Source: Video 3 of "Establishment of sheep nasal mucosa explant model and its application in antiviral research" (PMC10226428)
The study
The authors culture 8 mm discs of nasal mucosa from 6-month-old lambs, mucosal side up, on transwell membranes at an air-liquid interface (37°C, 5% CO2). They assess the condition of the explants over time in culture, then use them to study pseudorabies virus infection and nasal Bacillus subtilis.

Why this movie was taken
It appears to be one of the supplementary videos used to check the cilia of explants at different culture times. The explant was folded so that the cilia faced outward, and the fold was filmed by ordinary light microscopy. There is no fluorescent marker; colours are those of the transmitted-light image. Single panel, with no label, clock or scale bar in the frames shown. The file caption is uninformative, so the culture day, and whether this explant received any treatment, are unsure. Frame interval and scale are not stated.

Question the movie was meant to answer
Is there ciliary movement along the outward-facing edge of the folded explant, and if so, where and of what kind?

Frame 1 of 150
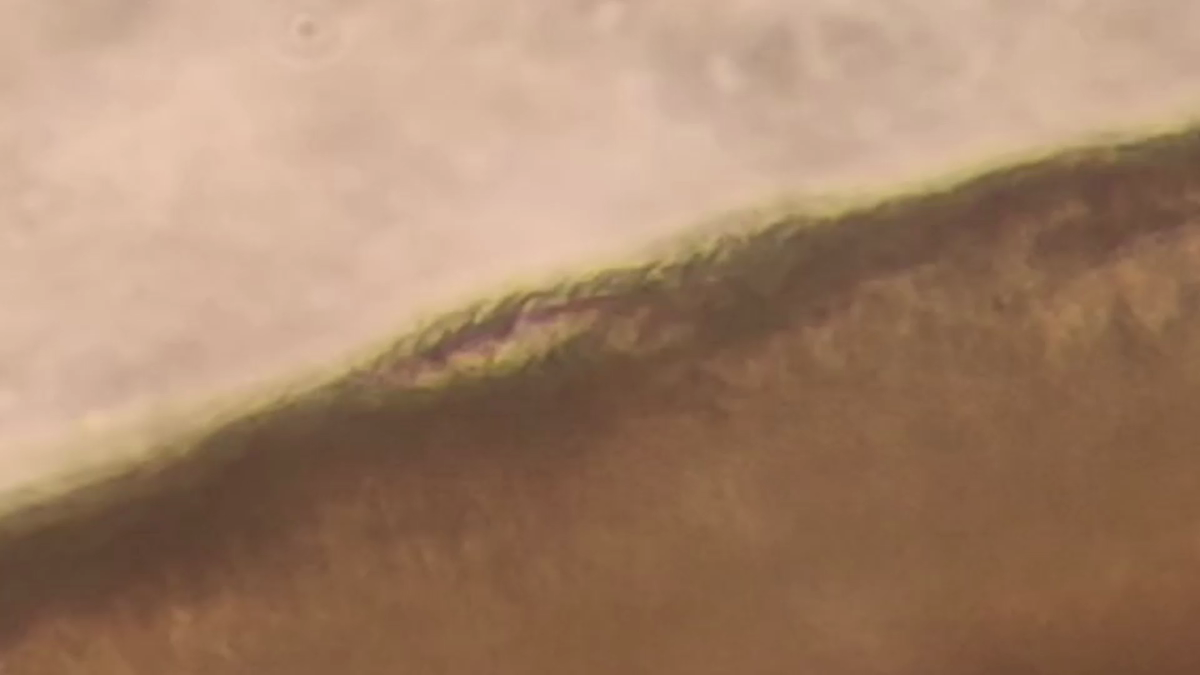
The system is the airway lining of a lamb's nose, folded so that its ciliated surface faces the surrounding fluid. In nasal mucosa generally, a pseudostratified epithelium of multiciliated, goblet and basal cells sits on a vascular, gland-bearing lamina propria. Each multiciliated cell carries a few hundred motile cilia, in which ATP-driven dynein arms slide microtubule doublets to produce a fast power stroke and a slower recovery stroke, typically around ten beats per second when warm. Neighbouring cilia are coupled through the fluid and beat in metachronal waves that carry mucus and trapped pathogens away. The movie asks whether cultured epithelium keeps this activity, a sensitive sign of energy supply and cell health.

Here the explant still has a continuous outer border, and its dense rim is probably the epithelium seen through the thickness of the fold. Along the middle of the fold, short, fine projections lean in a shared direction, as expected of cilia with common polarity or bundles of them caught in similar phases. Toward both ends the border shows only a soft fringe, which could be blurred cilia or merely a defocused edge. One frame shows probable cilia but cannot show beating; that needs shape changes along this fringe while the tissue beneath stays still.

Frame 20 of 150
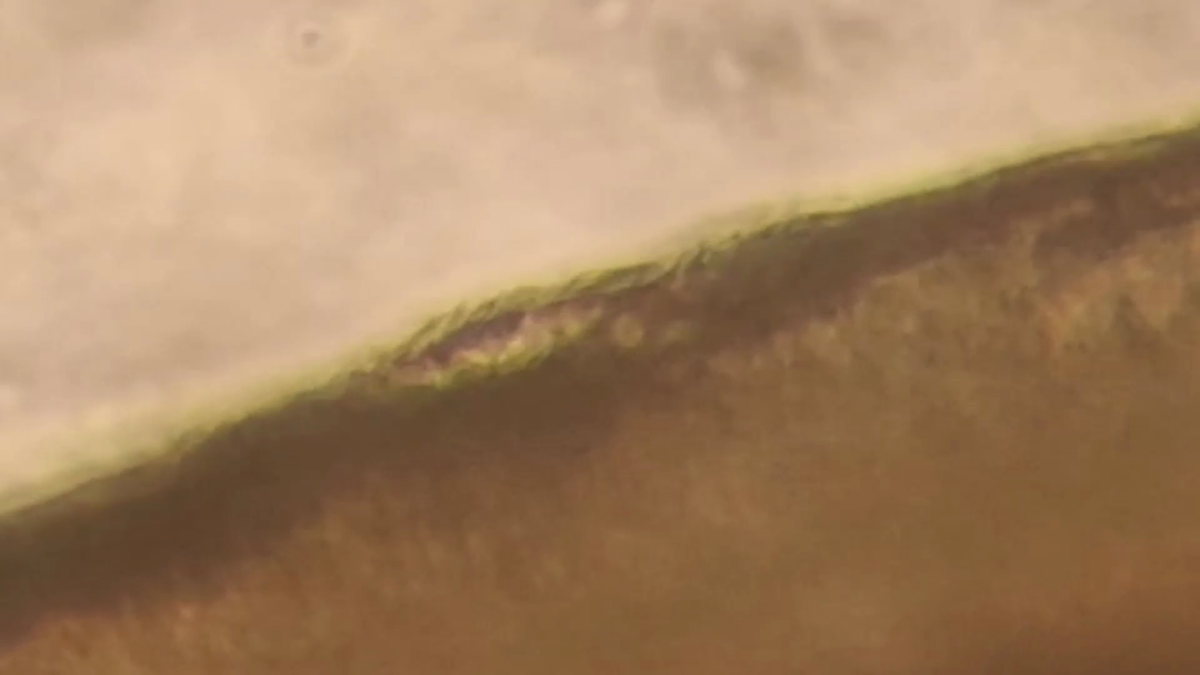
The cilia along the middle of the fold are very probably beating. The fine projections change tilt and spacing from one frame to the next: they stand as separate slanted tufts, lie flatter along part of the border, separate again, and by now are pressed closer to the surface in places. The deeper tissue keeps its outline, and the tufts change shape relative to it, so drift alone does not explain this. Repeated reversal fits dynein-driven bending, with neighbouring tufts at different phases of their strokes. A second stretch, just beyond the main patch, carries short tufts that change as strongly, so active multiciliated cells occupy two neighbouring stretches from the start.

Tuft positions in one frame do not predict those in the next, so the strokes are too fast or too irregular to follow at this sampling. Neither beat frequency nor a travelling metachronal wave can be read.

Toward both ends the fringe stays soft, so activity there is unresolved. Just beneath the active stretch, a small rounded body becomes clearer, fades and sharpens again while moving only with the tissue. It is probably a cell or mucus droplet changing slightly in focus; no net transport is evident.

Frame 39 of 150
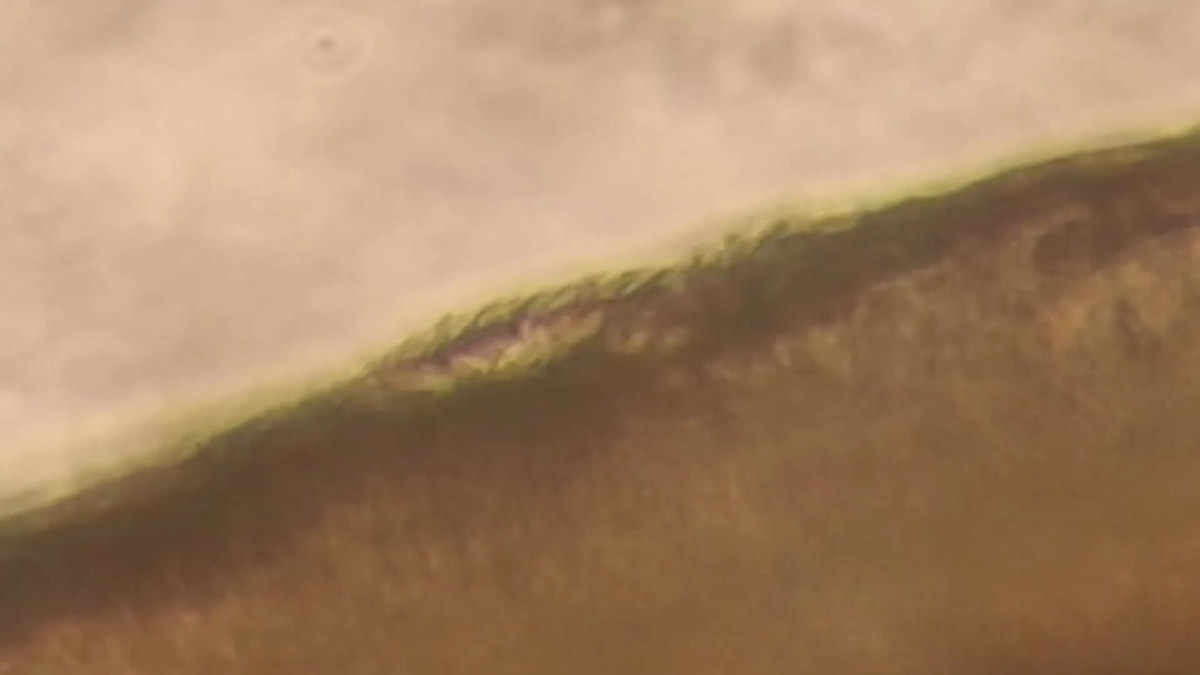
The cilia along the middle of the fold keep cycling, so their bending is sustained rather than a single twitch. Slanted tufts stand apart, merge into a flatter layer, lie as long, low streaks, then separate again by the current frame, while the epithelium beneath holds its outline. They keep leaning the same way throughout, consistent with neighbouring cells sharing a beat axis.

The adjoining stretch keeps changing too, its short, uneven tufts now standing clear. Its activity is about the same as at the start, as is that of the main patch, so beating is steady in both and has not spread along the border. Raised and flattened groups lie side by side, so the cilia are not all in phase. That would suit metachronal coupling, but no single crest can be followed.

The rounded body beneath still fades and sharpens in place, and a speck out in the fluid wavers with little net travel, so beating is supported but effective transport is not shown. The far ends remain unresolved.

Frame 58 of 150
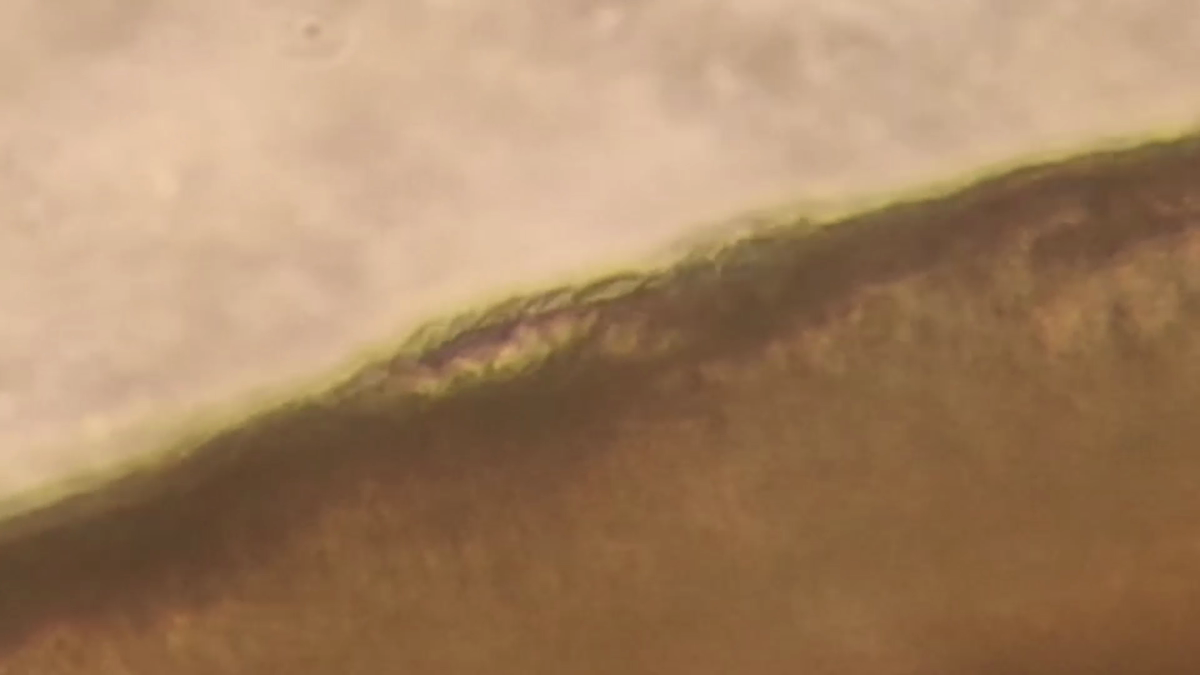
The cilia along the middle of the fold keep bending and returning, so their motors are still working against the fluid. Separate slanted tufts sink into a long, low layer, stand apart again along most of the stretch, and are now lying down once more. In the flattened state their tips arch over the neighbouring tufts and leave a pale gap beneath, which suggests that the shafts bend while their bases stay anchored in the epithelium. The tufts do not all move together, and in the adjoining stretch a faint, taller fringe comes and goes. These phase differences suit fluid-coupled beating, but neither wave direction nor frequency can be trusted at this sampling.

Fluid outside the epithelium is now seen to flow. From about frame 41 a large, faint, out-of-focus body enters above the smooth border and advances steadily toward the main patch, and a small pale particle farther out moves the same way, both in the direction the tufts lean. Cilia with shared polarity could drive this, though a background current could too. The nearby speck wavers without joining them, so it is probably stuck or in another plane. The ends of the fold still show no resolvable beating.

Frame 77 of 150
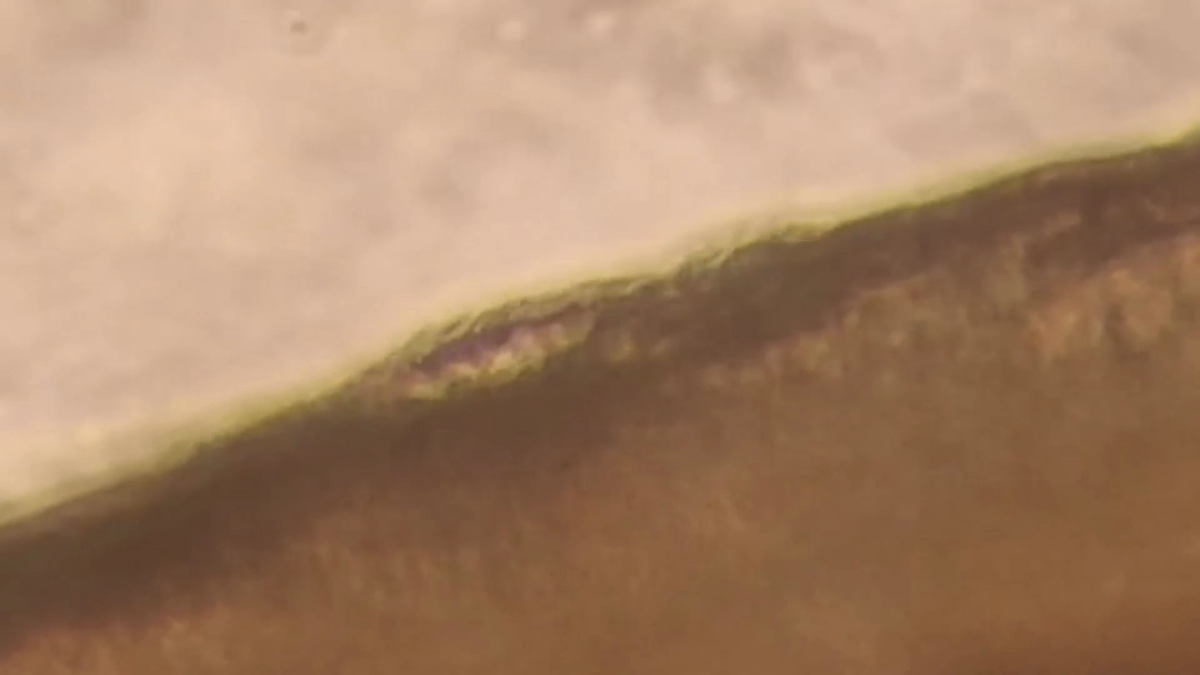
The cilia along the middle of the fold are still bending and recovering, with no sign of stalling. The arched layer seen at the start of this interval is gone in the very next frame and returns within a few more, so it is a brief posture and not a lasting one. Slanted tufts and smoother outlines continue to alternate, ending as a compact, low brush. The adjoining stretch behaves similarly, its short slanted tufts alternating with a smoother outline.

Both stretches sometimes smooth over together, when the whole border also shifts slightly, so some of that apparent synchrony may be movement or focus rather than shared beat phase. The changing shape of the tufts still favours active bending.

The fluid keeps flowing along the fold. The large blurred body passes from beside the upstream end of the main patch to a position outside its middle, gradually moving farther from the surface, while the pale particle beyond it travels steadily the same way and somewhat faster. The speck still only wavers. Two travellers sharing one direction show a current that ciliary beating could drive, but their different focal planes prevent a speed profile. Farther along the fold the border stays smooth under a soft fringe, so cilia there may be missing, still or simply unresolved.

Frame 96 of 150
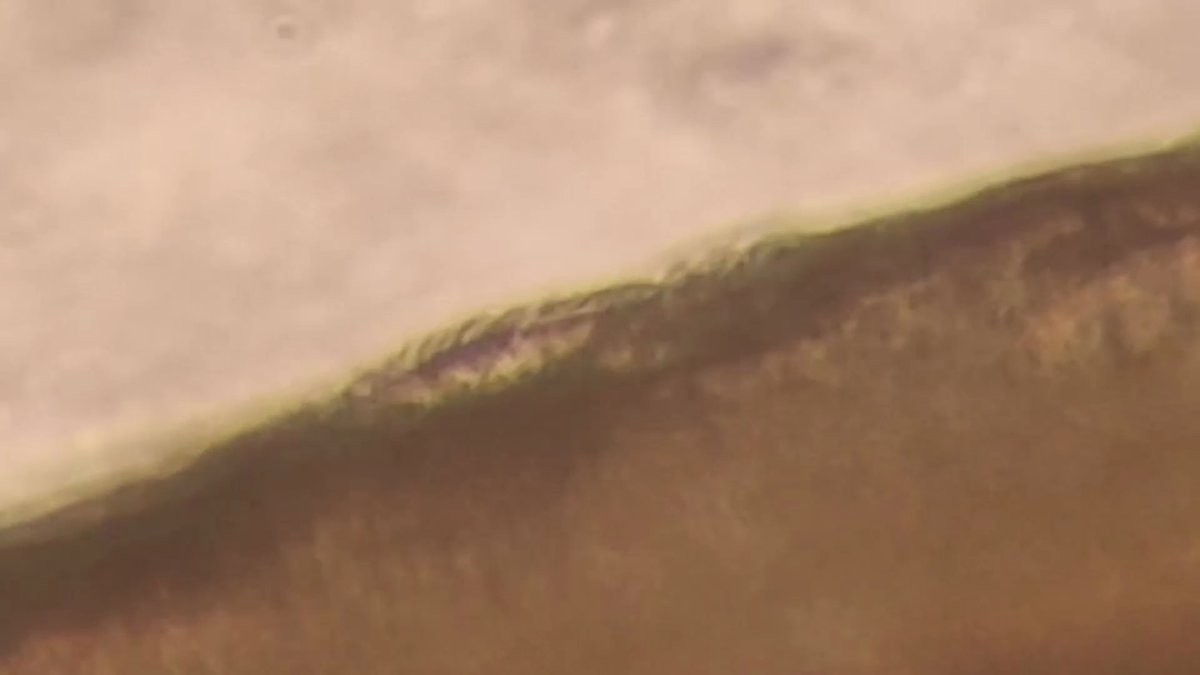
The cilia along the middle of the fold are still cycling through their strokes, so their motors remain powered. The compact brush breaks into slanted tufts and smooths over more than once, and by now one end of the patch carries clearly separate, leaning tufts while the other forms a long, low layer over a pale gap. The same arched posture seen earlier has therefore returned, which fits repeated bending about fixed bases. The adjoining stretch also alternates between smooth and tufted, ending with distinct short tufts.

Farther along, the soft fringe becomes faintly uneven at moments and then smooth again; sparse or defocused cilia could do this, but the change is too small to count as beating.

The current along the fold persists. The large blurred body continues past the main patch and the adjoining stretch in the same direction as before, becoming more compact as its focus changes and finally overlapping fixed dark marks farther out. Those marks move only with the tissue, so they lie in the dish or its background. The body's slow, steady passage in the direction the cilia lean is consistent with cilia-driven flow. It lies well away from the surface and out of focus, so it says little about fluid speed next to the cilia.

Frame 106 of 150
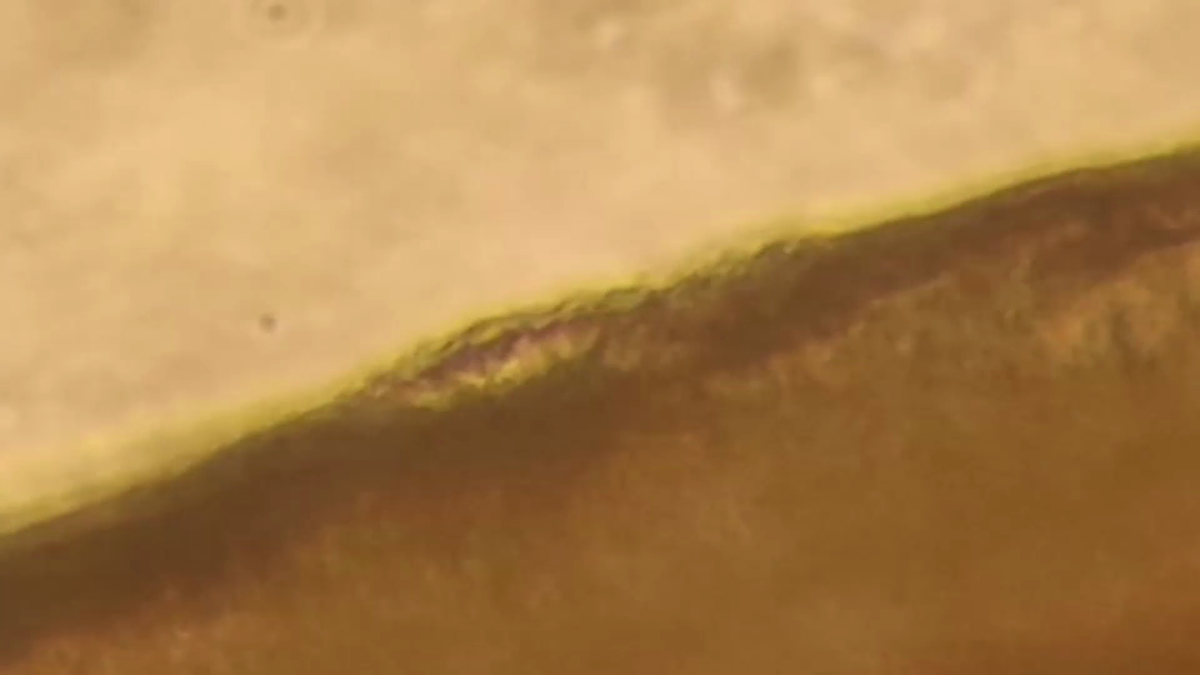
Fluid close to the cilia is now seen moving fast in the direction the tufts lean. One small, sharp particle passes just above the active patch toward the adjoining tufted stretch, while another follows from above the smooth side and approaches the patch at the end. The second turns from pale to dark on the way as its focus changes, but it can be followed in every frame as one object. Both advance at nearly the same speed, roughly a tuft length per frame and about twice that of the large blurred body now leaving the field farther out. Faster flow near the epithelium than far from it is what asymmetric, shared-polarity ciliary strokes would produce, whereas an imposed current past a passive surface would normally slow toward it. The comparison remains tentative because the blurred body lies in another plane.

This is fluid flow, not demonstrated mucus clearance. The tufts in both stretches keep separating and flattening, ending low and uneven. Farther along, the border stays smooth, so beating there is unresolved. The final overall tint change also affects cell-free fluid, so it comes from the imaging, not the tissue.

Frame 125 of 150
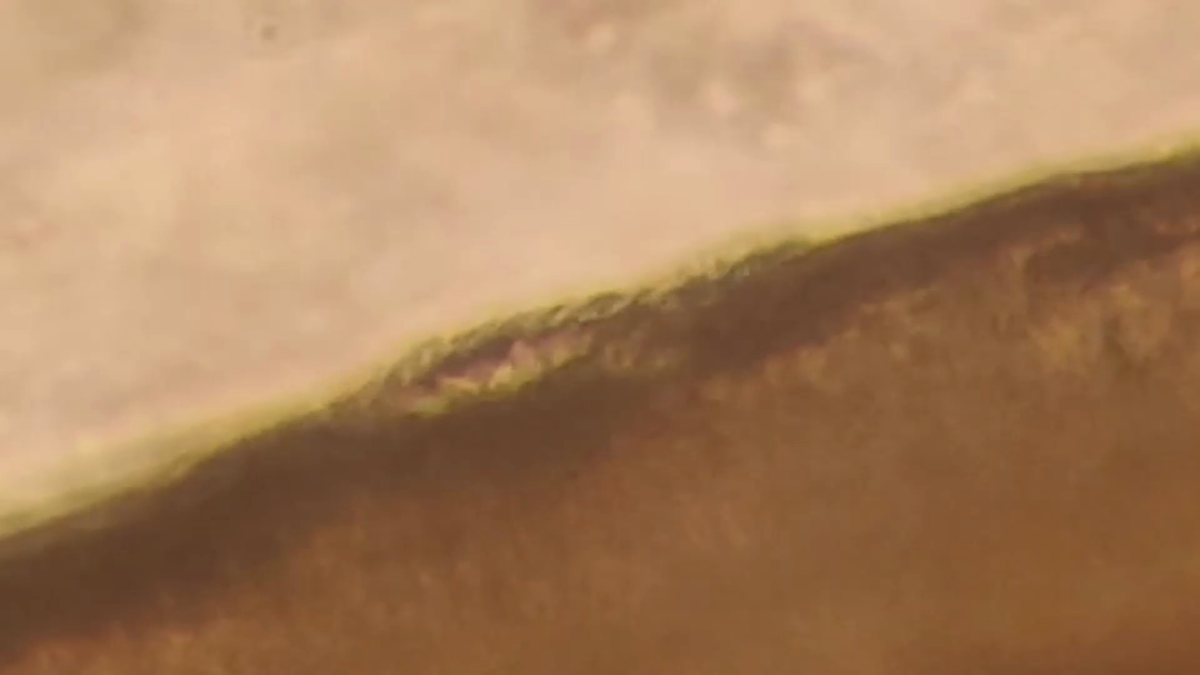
The cilia are still bending, and the fluid beside them continues to flow in one direction. The particle that was approaching the active patch passes over it and then over the adjoining stretch, following the curve of the fold at a fairly constant distance. It blurs on the way, probably by leaving the focal plane, but remains faintly traceable to the end of the interval, by which time it has slowed by roughly a fifth. A fainter particle somewhat farther out passes the adjoining stretch in the same direction, at a similar or slightly lower speed. The distant speck only wavers.

This strengthens the case for flow along the epithelium, but the followed particle does not speed up above the visible patch. The current may therefore be driven by many cilia along the fold, including some not resolved on the smooth side, or be partly a background current.

The tufts keep alternating between separate and flattened, ending distinct and leaning broadly downstream, which suits a shared stroke direction but does not identify the power stroke. The smooth border farther along still shows no resolvable beating.

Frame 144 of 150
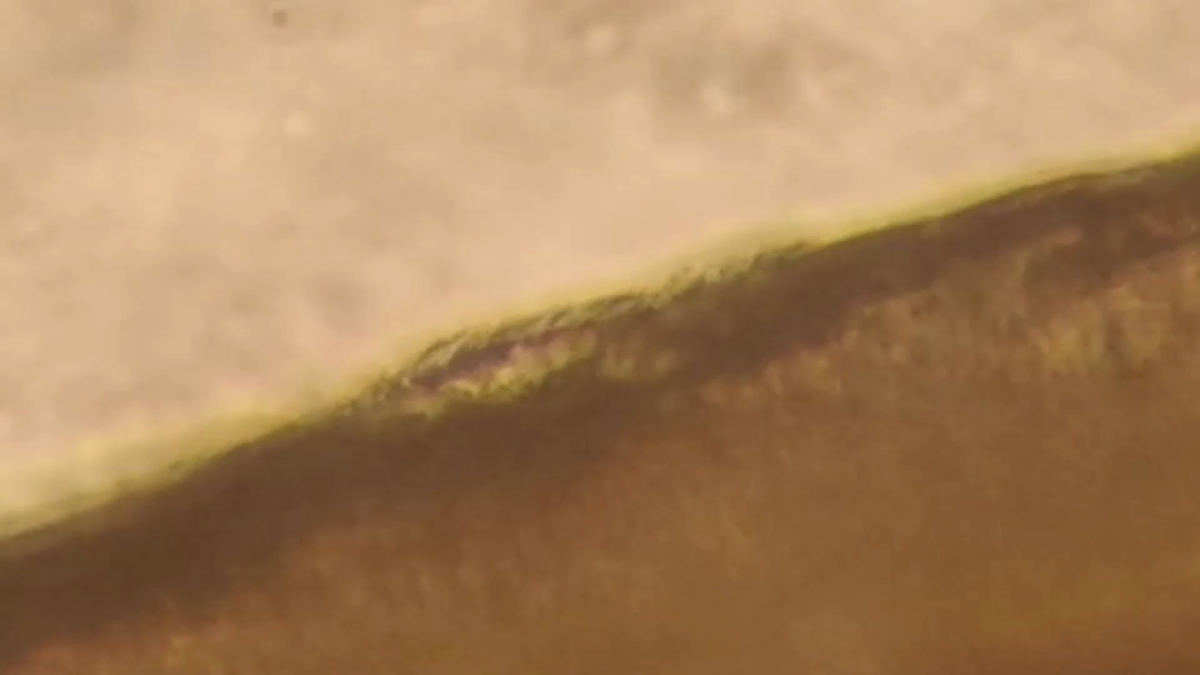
The cilia are still beating near the end of the movie, with no clear sign of running down: the main patch and adjoining stretch change almost as strongly from frame to frame as they did at the start. In the main patch, slanted tufts stand apart, partly merge, then separate clearly again before settling into a lower, still slanted layer. The adjoining stretch also alternates between rough and smoother outlines and ends low and uneven.

The current along the fold continues in the direction the tufts lean, which fits shared polarity. The blurred particle followed earlier moves on beyond the adjoining stretch. Then, from about frame 133, a second large, out-of-focus body enters above the smooth border and advances toward the upstream end of the main patch, with a small pale particle travelling the same way much farther out. A clump of shed cells or mucus could look like this, but its nature cannot be read. The distant speck only wavers.

On the smooth side, the soft fringe becomes hazy and uneven as the large body passes in front of or behind it, so this change is not evidence of cilia beating there. The movie therefore supports sustained beating in two neighbouring stretches, and leaves open whether the rest of the border has lost its cilia or merely hides them.

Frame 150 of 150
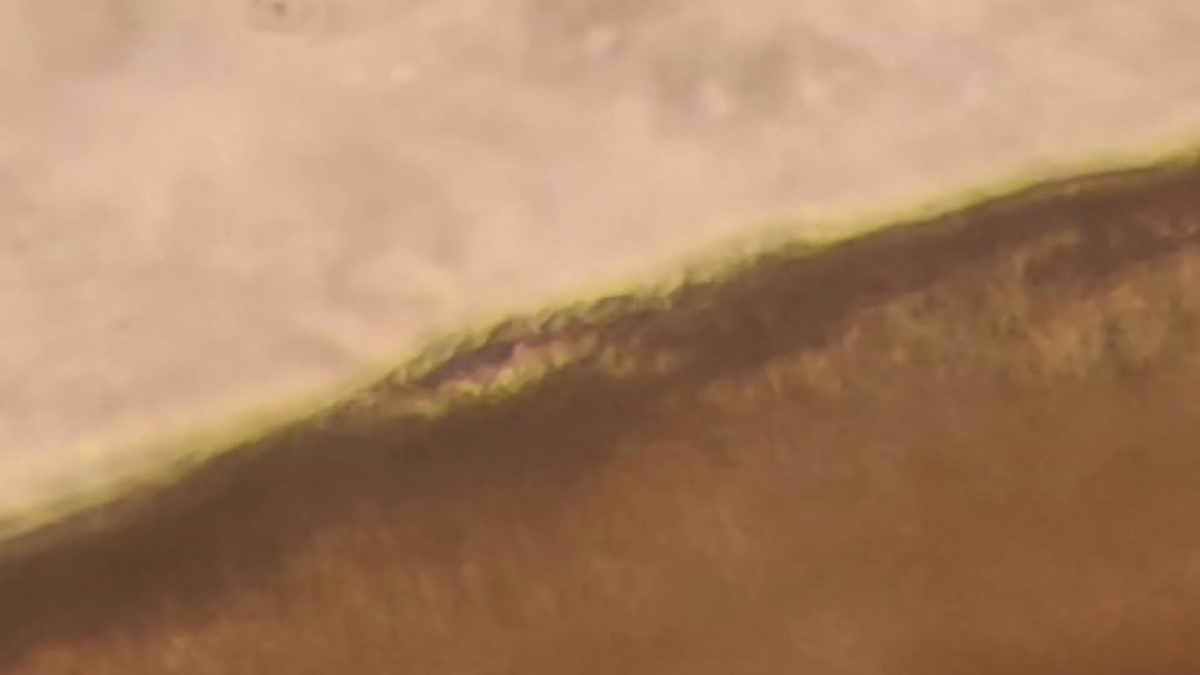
The cilia keep beating to the last frame, and fluid well beyond them is moving too. The tufts lie lower, then separate, and stand apart along most of the main patch by the end. The adjoining stretch stays rough and changes outline.

The large blurred body reaches the fluid just outside the upstream end of the main patch, while far out from the surface a small, pale particle advances steadily along the fold. Both travel in the direction the cilia lean and the earlier particles travelled; the epithelium stays in place, so this is not drift. They move at about the same speed as each other, and at about three fifths that of the sharp particles seen earlier beside the cilia. The slower movement far out fits flow driven from the surface, but the large body is nearer the border and no faster, probably because it lies in another focal plane. The speed profile therefore does not exclude a background current.

The movie therefore supports sustained beating in two neighbouring stretches. Their contribution to the flow, the beat frequency and the state of the smooth border remain open.

